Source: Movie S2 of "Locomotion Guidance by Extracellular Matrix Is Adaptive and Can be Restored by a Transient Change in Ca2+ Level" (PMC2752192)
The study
The authors film keratocytes from goldfish (Carassius auratus) scales, re-seeded on coverslips coated with fibronectin either as 10 µm-wide trails or homogeneously. They ask how the substrate and intracellular calcium affect cell movement. Calcium is manipulated by uncaging: cells are loaded with a caged calcium compound (NP-EGTA AM), and a light exposure releases calcium inside the cell.

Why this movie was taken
It shows a cell on homogeneous fibronectin, with no trails, before and after calcium uncaging at time zero. Left panel: DIC image. Right panel: the same cell by calcium imaging in pseudo-colour, using a loaded indicator (Calcium green-1 or Fura-red; which one is not stated for this movie, and no colour key is shown). Whether the uncaging light was focused or wide-field is also not stated. The printed clock (min:sec, negative before uncaging) runs from -0:21 to 5:36; the caption gives one image every 3 s. Scale bar 10 µm.

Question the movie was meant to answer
What do the calcium signal and the cell's shape and movement do before and after uncaging on a uniform substrate?

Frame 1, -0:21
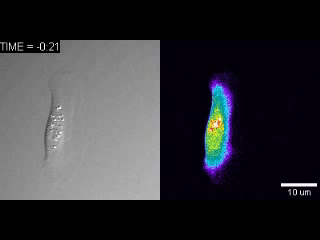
This is a single fish keratocyte, an epidermal cell built for fast crawling. In these cells generally, actin polymerises along the front of a broad, thin lamellipodium and pushes the membrane forward, while myosin II contracts the network at the rear and sides, hauls the cell body along and helps release adhesions to the fibronectin. Calcium can act on both contraction (through myosin light chain kinase) and adhesion turnover (for example through calpain), so suddenly releasing it from its cage tests how the cell's motor balance responds when no trail guides its shape.

Twenty-one seconds before uncaging, the cell already looks polarised: its long axis lies across the probable direction of travel, with a sharply defined rear edge on one side of the granule-filled body and a faint, thin lamellipodium spreading from the other side and around both ends. A single frame cannot show whether it is moving. The calcium indicator is strongest in the body, with a small peak among the granules, and fades into the lamellipodium. Much of that gradient probably reflects thickness and dye content, and the peak may be dye held in organelles, so I would take this as the resting baseline rather than a true calcium gradient.

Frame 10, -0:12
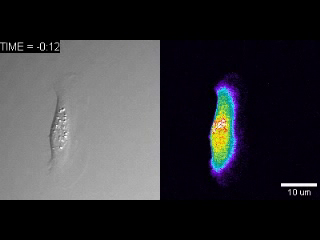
The keratocyte is gliding steadily before any calcium is released. Its sharply defined rear edge and the front of its body have both advanced about 1.5 µm in 9 s, toward the lamellipodial side, so it travels at roughly 10 µm/min with its long axis across its path. This confirms the polarity inferred earlier. Because front and rear keep pace and the outline barely changes, actin-driven protrusion and rear retraction are probably closely balanced, with adhesions letting go smoothly rather than sticking and snapping.

The indicator signal holds nearly steady until -0:15, then rises through most of the body by -0:12, with faint signal more visible in the lamellipodium. This precedes uncaging by 12 s, so it may be a spontaneous calcium rise; in other work, moving keratocytes show transients, some through stretch-activated channels. A slight thickening or focus shift could contribute, and one time point cannot establish a lasting rise.

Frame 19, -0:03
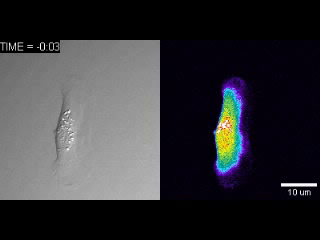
The keratocyte is still crawling steadily just before calcium release. Its rear edge has advanced about 1.5 µm in 9 s, again close to 10 µm/min.

The middle of the rear margin draws into a small point by -0:06 and keeps it at -0:03, while the margin on either side moves on slightly further. This is probably an adhesion or short retraction fibre that is slow to release under myosin-driven tension, so detachment is not perfectly even, though the drag is too weak to slow the cell noticeably. The front of the body also becomes a little uneven, with one part bulging ahead, suggesting local differences in forward flow or thickness.

The indicator signal stays near its -0:12 level, with its peak still travelling with the granules. The earlier increase therefore looks like a modest step, not a brief spike, though thickness or focus could still explain it.

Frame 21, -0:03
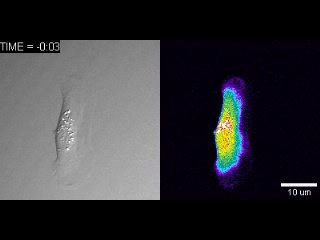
No biological time passes here: the clock stays at -0:03, and the keratocyte's granules, the small point on its rear margin and the indicator pattern all keep the same positions. A cell crawling at about 10 µm/min should move roughly 0.5 µm in one 3 s interval, so this is the same recorded moment repeated and not a pause in crawling.

It therefore serves as the last pre-release reference. The cell is polarised across its path, with a broad, thin lamellipodium ahead and one slightly lagging point at the rear, and its indicator signal is already somewhat above that at the start. Any response to uncaging should be judged against this state and not against a perfectly quiet cell. Extra myosin contraction would probably show as a narrowing body or faster rear retraction, and altered adhesion as a change in how that rear point lets go.

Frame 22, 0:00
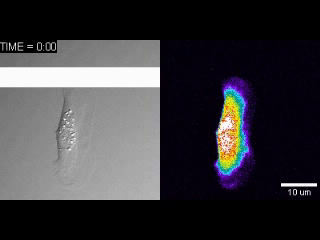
The uncaging flash has gone off, and the keratocyte's calcium rises through the whole cell body within one 3 s interval. The indicator's strongest level, previously confined to a patch by the granules, now covers much of the body, and intermediate levels reach further toward both ends and the front. The saturated band across the DIC image is probably the flash caught mid-scan. No matching band appears in the indicator panel, so stray light is unlikely to explain the rise. NP-EGTA releases calcium almost at once, and diffusion could spread it across a body this small within seconds. The near-saturated display hides the peak's true size.

The cell's mechanics have not visibly responded. Its rear and granules advance about 0.5 µm, near the earlier pace, without obvious narrowing. The lagging rear point has become blunter, probably because an adhesion is releasing, but that could be ordinary detachment already under way. Any myosin or adhesion response would need longer to show.

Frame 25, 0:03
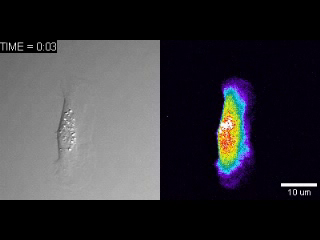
The keratocyte's indicator peak has already begun to fall 3 s after uncaging. The strongest level shrinks back to a patch among the granules, much like its pre-release extent, but the rest of the body stays clearly above its pre-release level, and lower levels reach slightly further into the front. Because the rise persists in an image taken after the flash is over, it is not just stray light; calcium is probably being bound by buffers and unphotolysed cage and removed by pumps, with some diffusing forward. Bleaching by the flash might add to the fall.

The cell's advance is much smaller than before: its granules move only about 0.1 µm and its rear edge gains perhaps 0.2 to 0.3 µm, against the 0.5 µm expected. That might be an early slowing, but one interval is too short to tell. The body keeps its width, so no strong contraction is evident. The rear point now trails as a fine spur, probably a retraction fibre still attached, so the release I suggested at time zero was at most partial.

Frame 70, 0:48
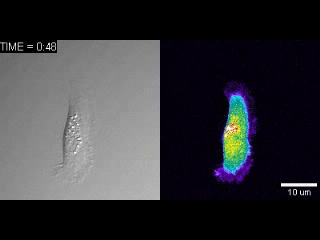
The keratocyte has largely stalled after the calcium release: its rear edge and granules advance only about 1.5 µm in 45 s, roughly 2 µm/min against about 10 before. The slowing I could only suspect at 0:03 is therefore real.

The first calcium peak decays until 0:09, then the indicator jumps again through the body and lamellipodium at 0:12, to nearly the first peak's level, and falls away over the next 9 to 12 s. No second band of light crosses the DIC image, so this may be the cell's own calcium entry or release, though an unseen second exposure cannot be excluded. Through the body the signal is back near its starting level by about 0:27 and then changes little, so the motility defect outlasts both peaks.

By 0:09 to 0:18 the lamellipodium looks rougher, probably thickening and ruffling as well as receiving calcium. By 0:24 its margin is ragged, and it draws back at both ends, shortening the cell by about 3 µm, while the leading edge makes almost no net progress. Activating myosin contraction alone speeds keratocytes up in other work (PMC3086868), so a front that has lost its grip is the likelier cause of the stall; flash damage is another possibility. The fine mid-rear spur disappears, but from about 0:40 one rear corner extends backward by about 1.5 µm, a first sign of protrusion from the rear.

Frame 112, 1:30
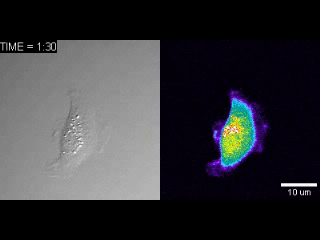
The keratocyte is losing its single-front polarity: it now protrudes from the rear as well as the front, so it spreads across its short axis without travelling. The granules stay nearly in place for 42 s. A thin flap starts from the mid-rear margin at about 1:00 to 1:09 and persists, reaching about 2 µm behind the body, while the rear corner continues to extend backward, by about another 2 µm. The front has also restarted, its thin margin gaining 3 to 4 µm. Meanwhile the ends draw in, and the body shortens from about 22 to 19 µm and widens from 7 to about 9.5 µm.

Actin assembly has probably escaped the rear, where actomyosin bundles normally suppress it; weakened or redistributed contraction could explain both this and the rounding. The body's indicator signal changes little, so no new calcium rise accompanies this. The bright spot in the rear flap is probably a thickened fold.

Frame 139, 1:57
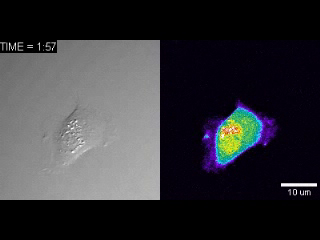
The keratocyte is becoming bipolar: its protrusive activity gathers into two opposed lamellipodia, which stretch the cell between them without carrying it anywhere. The mid-rear flap briefly folds back against the body at about 1:39, as a ruffle would. It then spreads outward again and by 1:57 has joined the protruding rear corner in one broad sheet reaching about 4 µm beyond the body. The original front gains about 2.5 µm but narrows. The body shortens from about 19 to 16 µm and widens from 10 to 13 µm, expanding both ways, while the granules shift by well under 1 µm.

Between the two sheets, the flanks become smooth and nearly straight, and the lower flank of the old front loses its fringe. Actomyosin bundles have probably moved from the rear to these sides, suppressing protrusion there while the two actin networks pull against each other. The body's indicator signal shows no new rise, so this looks like a self-sustaining reorganisation following the two early calcium peaks, though flash damage remains possible.

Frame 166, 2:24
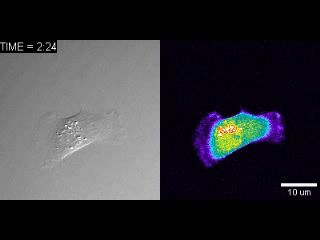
The keratocyte's two opposed lamellipodia are now in a tug-of-war that stretches the cell along its former axis of travel. Over 27 s the old rear sheet gains about 2.5 µm and the old front about 2 µm, so the cell grows from roughly 21 to 26 µm tip to tip, while its granules drift less than 1 µm toward the old rear. The body lengthens from 13 to 17 µm along this axis and narrows from 16 to 13 µm across it, reversing its original proportions.

The old rear sheet loses its bright fold by about 2:09 and becomes a smooth, continuous crescent, as an established leading edge would. The flanks draw in and leave fine projections, probably retraction fibres, and become concave beside each sheet. This fits tension between two well-adhered fronts, with actomyosin along the flanks keeping protrusion confined to the ends. The indicator shows no new rise, further supporting reorganisation that outlasts the early calcium peaks.

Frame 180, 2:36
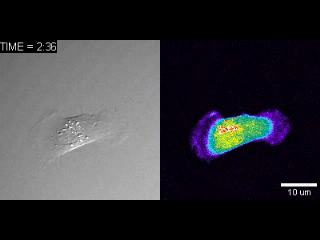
The tug-of-war continues, and the keratocyte is drawn out further with no net travel. Its two lamellipodia now span about 28 µm tip to tip, up from 26. The sheet farther from the granules gains about 1.5 µm in 12 s, near the cell's former crawling speed, while the granule-side sheet gains under 1 µm. The far sheet loses its small bright folds and opens from a ragged edge into a smooth fan, as if its actin assembly and adhesion had become continuous along the margin.

The granule-side sheet develops a dim band behind its rim and a bright streak at one end, probably a thinned zone and a local fold, and its opposite corner draws in by over 1 µm. The body narrows from about 13 to 11 µm, and the point on one flank flattens as its fibre fades, consistent with tension and contraction along the flanks. The granules stay put, so neither side is clearly winning. The indicator shows no new rise.

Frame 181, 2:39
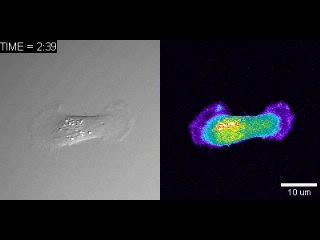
The keratocyte's granule-side corner has let go and the cell has straightened into a narrower, dumbbell-like shape, still drawn between two opposed lamellipodia. That corner has pulled in by about 3 µm, leaving fine retraction fibres, and the granules have shifted about 1 µm the same way. The body has narrowed from about 10.5 to 8.5 µm at the granule end and lengthened from roughly 18 to 21 µm, and the opposite flank has changed from a slight outward bulge to straight or concave. Actomyosin along the flanks probably cinched the middle once the corner's adhesions failed.

How fast this happened is unclear. Both sheets also extend, to about 30 µm tip to tip, and shift sideways by about 2.5 µm at one end, which would need some 50 µm/min, and the granules rearrange as much as they had recently been doing in 20 to 40 s. The recording therefore probably skips some tens of seconds here although its clock advances only 3 s. Gradual retraction is then as plausible as elastic recoil, and later clock times may understate the time since uncaging. The indicator still peaks among the granules with no body-wide rise, though a brief pulse inside such a gap would be missed; the brighter spot in the granule-side sheet is probably a fold.

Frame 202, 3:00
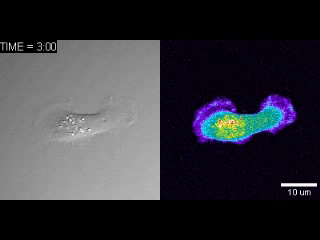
The keratocyte stops lengthening, and both lamellipodia turn toward the same side, bending the cell into a crescent. Over 21 s the far tip stalls and the granule-side tip draws in by about 1 µm, so the cell stays near 29 µm long. Each sheet gains about 1.5 to 2 µm sideways, away from the flank whose corner let go at 2:39, and the far sheet pulls in at its opposite end. The granules drift less than 1 µm the same way. The purely opposed tug-of-war is therefore partly rotating, probably because adhesion is now weaker on the released side.

Between the sheets, the inner flank stays smooth and becomes more concave, as expected for a tensed actomyosin bundle that blocks protrusion. On the outer flank, a small fringe emerges beside the granules from about 2:48 and reaches roughly 1 µm, so suppression there may be failing locally. The bright spot in the granule-side sheet spreads out and fades, supporting a transient fold. The indicator shows no new rise.

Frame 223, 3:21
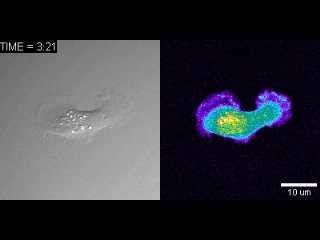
The keratocyte is converting its end-to-end tug-of-war into shared protrusion toward one side. Over 21 s both lamellipodia gain about 1.5 µm toward the inner side of the crescent and swing toward each other, narrowing the gap between them from 6 or 7 to about 4.5 µm. The cell shortens from 29 to 27 µm, mostly late in the interval, as if the outward pull at its tips is weakening.

The body follows at about half that pace: the inner flank and the granules each advance just under 1 µm. The outer flank lags, its fringe becoming more pointed, with fine lines that look like retraction fibres. I read that fringe as failing suppression at 3:00, but part of it may be membrane held by old adhesions.

Stronger indicator flecks spread across the far sheet as its margin roughens, probably thickening from ruffles rather than local calcium. The body's signal drifts slightly down, perhaps through thinning or a focus change, with no new rise, so steering probably reflects actomyosin tension and uneven adhesion.

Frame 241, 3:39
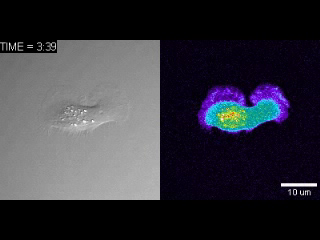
The keratocyte is starting to crawl again, roughly across the axis along which it had been stretched. Both lamellipodia advance about 1.5 µm in 18 s, and this time the granules and inner flank keep pace, giving roughly 5 µm/min, about half the pre-uncaging speed. The sheets also spread toward each other, closing the gap from about 4.5 to 1.5 µm, so two rival fronts are becoming neighbouring lobes of one front, though they have not fused.

The outer flank is becoming the new rear. Its pointed fringe is drawn in by about 3 µm, leaving a smoother margin with fine trailing fibres beneath the granules. This favours lingering adhesion over the failing suppression I proposed at 3:00; actomyosin contraction there is probably now strong enough to free it. As the rear lets go, the body can follow.

The far sheet's flecks largely fade as its rim smooths, supporting ruffles. The body shows no new calcium rise, so repolarisation needs no visible fresh pulse.

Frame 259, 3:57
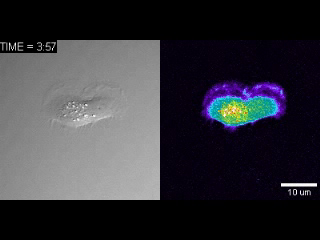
The keratocyte is rebuilding a single front: its two lamellipodial lobes meet, and by about 3:48 the cleft between them has closed into a shallow notch. Each lobe spreads sideways until their sheets abut, and lamellipodium now covers the concave flank I took for a tensed actomyosin bundle, so its block on protrusion has probably been lost. From 3:54 a narrow streak of stronger indicator signal marks the junction, probably a ridge where the sheets press together or overlap.

The cell shortens from about 26 to 24 µm. Its granules and rear each advance roughly 1.5 µm in 18 s, while the lobe tips gain only 0.5 to 1 µm, so the rear and body are catching up with the front. Fine fibres and a pointed tag trail behind the granules, suggesting contraction against remaining adhesions.

The indicator strengthens gradually through the body, without the one-interval jump seen at uncaging. The cell is compacting and the empty background dims over the same seconds, so thickening or a focus or detector change could explain this as easily as calcium. The brighter, rougher rims suggest ruffling.

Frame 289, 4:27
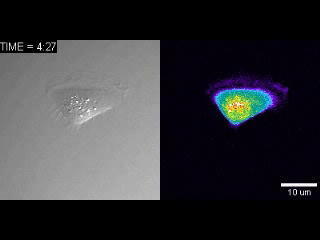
The keratocyte completes its single front: by 4:06 the notch between its lobes has filled and the junction streak is gone, leaving one continuous lamellipodium. Probably the two actin networks now advance together. The body's front indentation also flattens and then bows forward by 4:27, so the leading half looks like that of a polarised crawler again, while the fainter indicator in the sheet suggests that its ruffles are thinning out.

The rear is less settled. The body's front gains about 2 µm and the granules about 1.5 µm in 30 s, but the pointed rear gains under 1 µm, so it no longer catches up as it did at 3:57. Meanwhile the flanks straighten toward that point, and the body narrows from about 20 to 16.5 µm and deepens from 8.5 to 10, becoming triangular. Fine fibres along one flank and a shrinking tag at the tip suggest actomyosin is pulling the sides in against a lingering rear adhesion. The body's indicator creeps up until about 4:09 as the cell compacts and then levels off, with no abrupt calcium rise.

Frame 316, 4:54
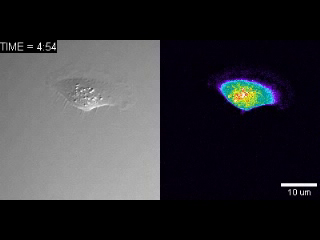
The keratocyte frees its lagging rear and crawls forward as a whole, at about 7 µm/min. The body's front and its granules advance steadily, by about 3 µm in 27 s. The rear gains only about 1 µm by 4:39, then about 3 µm in the next 15 s, briefly exceeding 10 µm/min. As it does, its sharp corner becomes blunt and the body shortens front to back from about 10 to 8.5 µm, undoing much of the triangular shape. This supports the lingering rear adhesion I proposed at 4:27: tension probably built until it gave way and the rear recoiled. Fine fibres along one flank and a small tag still mark incomplete detachment.

On the opposite flank, the lamellipodium spreads outward and backward as a lateral wing, while the rear margin beside it turns concave. The granules also drift 1 to 2 µm toward that flank, so the wing might be steering the cell toward its side. The sheet's indicator fades, probably as it thins. The body shows no sustained calcium rise, so rear release needed no visible new pulse.

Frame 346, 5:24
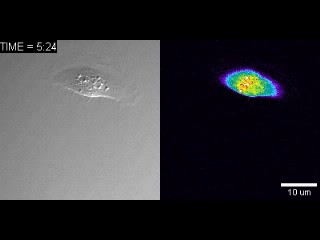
The keratocyte has nearly regained its original crawling form, a body elongated across its path behind one front, though the body is about a third shorter than before uncaging (14 against 22 µm). It moves steadily at about 6 to 7 µm/min, still below the pre-release pace. The rear finishes its catch-up first: the pointed margin and its tag are drawn in by 5:03, at roughly 11 µm/min, and the rear then slows to about the speed of the front. The body flattens front to back from about 8.5 to 7.5 µm. With the last strong adhesion probably gone, protrusion and rear retraction are close to balanced again, although fine fibres still trail from one flank.

The lateral wing persists and trails behind its end of the body. The granules drift a further 1 to 1.5 µm toward it while moving forward, weakly supporting my guess that it steers the cell.

The indicator fades further in the lamellipodium, through thinning or bleaching, and the body shows no new calcium rise. The loss of polarity that followed uncaging thus lasted minutes but was reversible.

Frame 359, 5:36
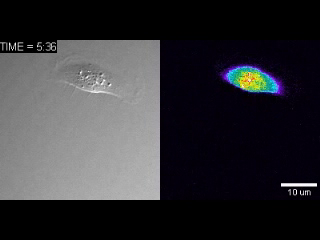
The keratocyte keeps crawling as one polarised unit to the end of the movie, still below its pre-uncaging pace. Its granules, body front and rear margin each advance about 1 µm in 12 s, roughly 5 to 6 µm/min, and the body keeps its proportions. Protrusion and rear retraction are therefore nearly balanced, although fine retraction fibres still trail from one flank.

The lateral wing loses its crumpled look and opens into a smoother rounded sheet, its outer edge extending about 1 µm, probably as actin assembly and adhesion become more even along its margin. The granules shift a further 0.5 µm or so toward it, again weakly supporting steering.

The indicator stays strongest among the granules, with only small fluctuations and no body-wide rise. Two calcium peaks, each lasting seconds, were thus followed by minutes of lost and rebuilt polarity, probably through altered actomyosin contraction and adhesion. A mock-photolysed cell in a companion movie of the study was crossed by a flash and kept crawling without stalling, and this cell recovered, so lasting light damage is unlikely, though one cell each cannot exclude a light effect.

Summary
A crawling keratocyte couples actin-driven protrusion at one front with myosin-driven retraction and adhesion release at the rear. Before uncaging (-0:21 to -0:03) this cell was elongated across its path and crawled at about 10 µm/min. At 0:00 its indicator signal jumped through the body within one 3 s interval and began falling by 0:03. A second body-wide jump, nearly as high, followed at 0:12, and the signal was back near its starting level by about 0:27. Travel dropped to 2 to 3 µm/min from 0:03 onward, and the lamellipodium became ragged and drew back by 0:24 to 0:33.

The old rear began to protrude at one corner by 0:48 and along its middle from about 1:00. By 1:57 two opposed lamellipodia were stretching the cell, which reached about 30 µm at 2:39. One corner had let go by then, across what is probably a gap of some tens of seconds in the recording. Both sheets turned toward one side by 3:00, and the body followed, fully in step by 3:39. The two lobes met at about 3:48 and formed one front by 4:06. The trailing rear came free between 4:39 and 5:03. At 5:36 the cell was polarised again and crawling at 5 to 6 µm/min, turned by about 65° from its first path and with a shorter body. Altered actomyosin contraction and adhesion probably underlie this sequence.

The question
The movie answers the descriptive question clearly for this one cell, but the cause only partly. Before uncaging, the signal was strongest among the granules, stepped up modestly at -0:12, and accompanied steady crawling. After uncaging came two body-wide peaks (0:00 and 0:12), each lasting seconds. The cell slowed at once, became bipolar (1:30 to 2:36), then rebuilt a single front (3:39 to 4:06) and resumed slower travel in a new direction (4:27 to 5:36), with no further abrupt body-wide rise in the recorded frames. Thickness and focus affect the indicator, and its near-saturated display hides the peaks' size. In the study's mock-photolysis movie a cell crossed by a flash kept crawling steadily, so calcium is the likely trigger. That is one other cell, and whether its light dose matched this one is not stated. Clock times after 2:36 may understate the true elapsed time.

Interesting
First, one uncaging flash is followed by two calcium peaks 12 s apart. The second has no band of light in the DIC image, so the cell may have added calcium of its own, through stores or stretch-activated channels. I am confident of the second rise, not of its source. Repeat in calcium-free medium, with emptied stores, or with stretch-channel block, using a ratiometric indicator.

Second, lost polarity far outlasts both peaks, and the former rear becomes a stable lamellipodium (1:00 to 2:36). The calcium may tip a self-sustaining motility state rather than drive shape continuously. Activating myosin contraction alone speeds keratocytes up in other work (PMC3086868), and the study's interference-reflection movie is described as showing detachment right after uncaging in another cell, so lost front adhesion is a good candidate for the stall. The timing is clear; the mechanism is a guess. Image labelled actin, myosin II and adhesion through uncaging, with and without blebbistatin.

Third, after one corner detaches (by 2:39), both sheets turn away from the flank on that side, which becomes the new rear. Uneven adhesion may therefore choose the new direction on a uniform substrate. Confidence is low, since this happened once and the detachment itself falls in a probable recording gap. Detach one flank of bipolar cells with a micropipette or local laser cut, and see whether that side becomes the rear.

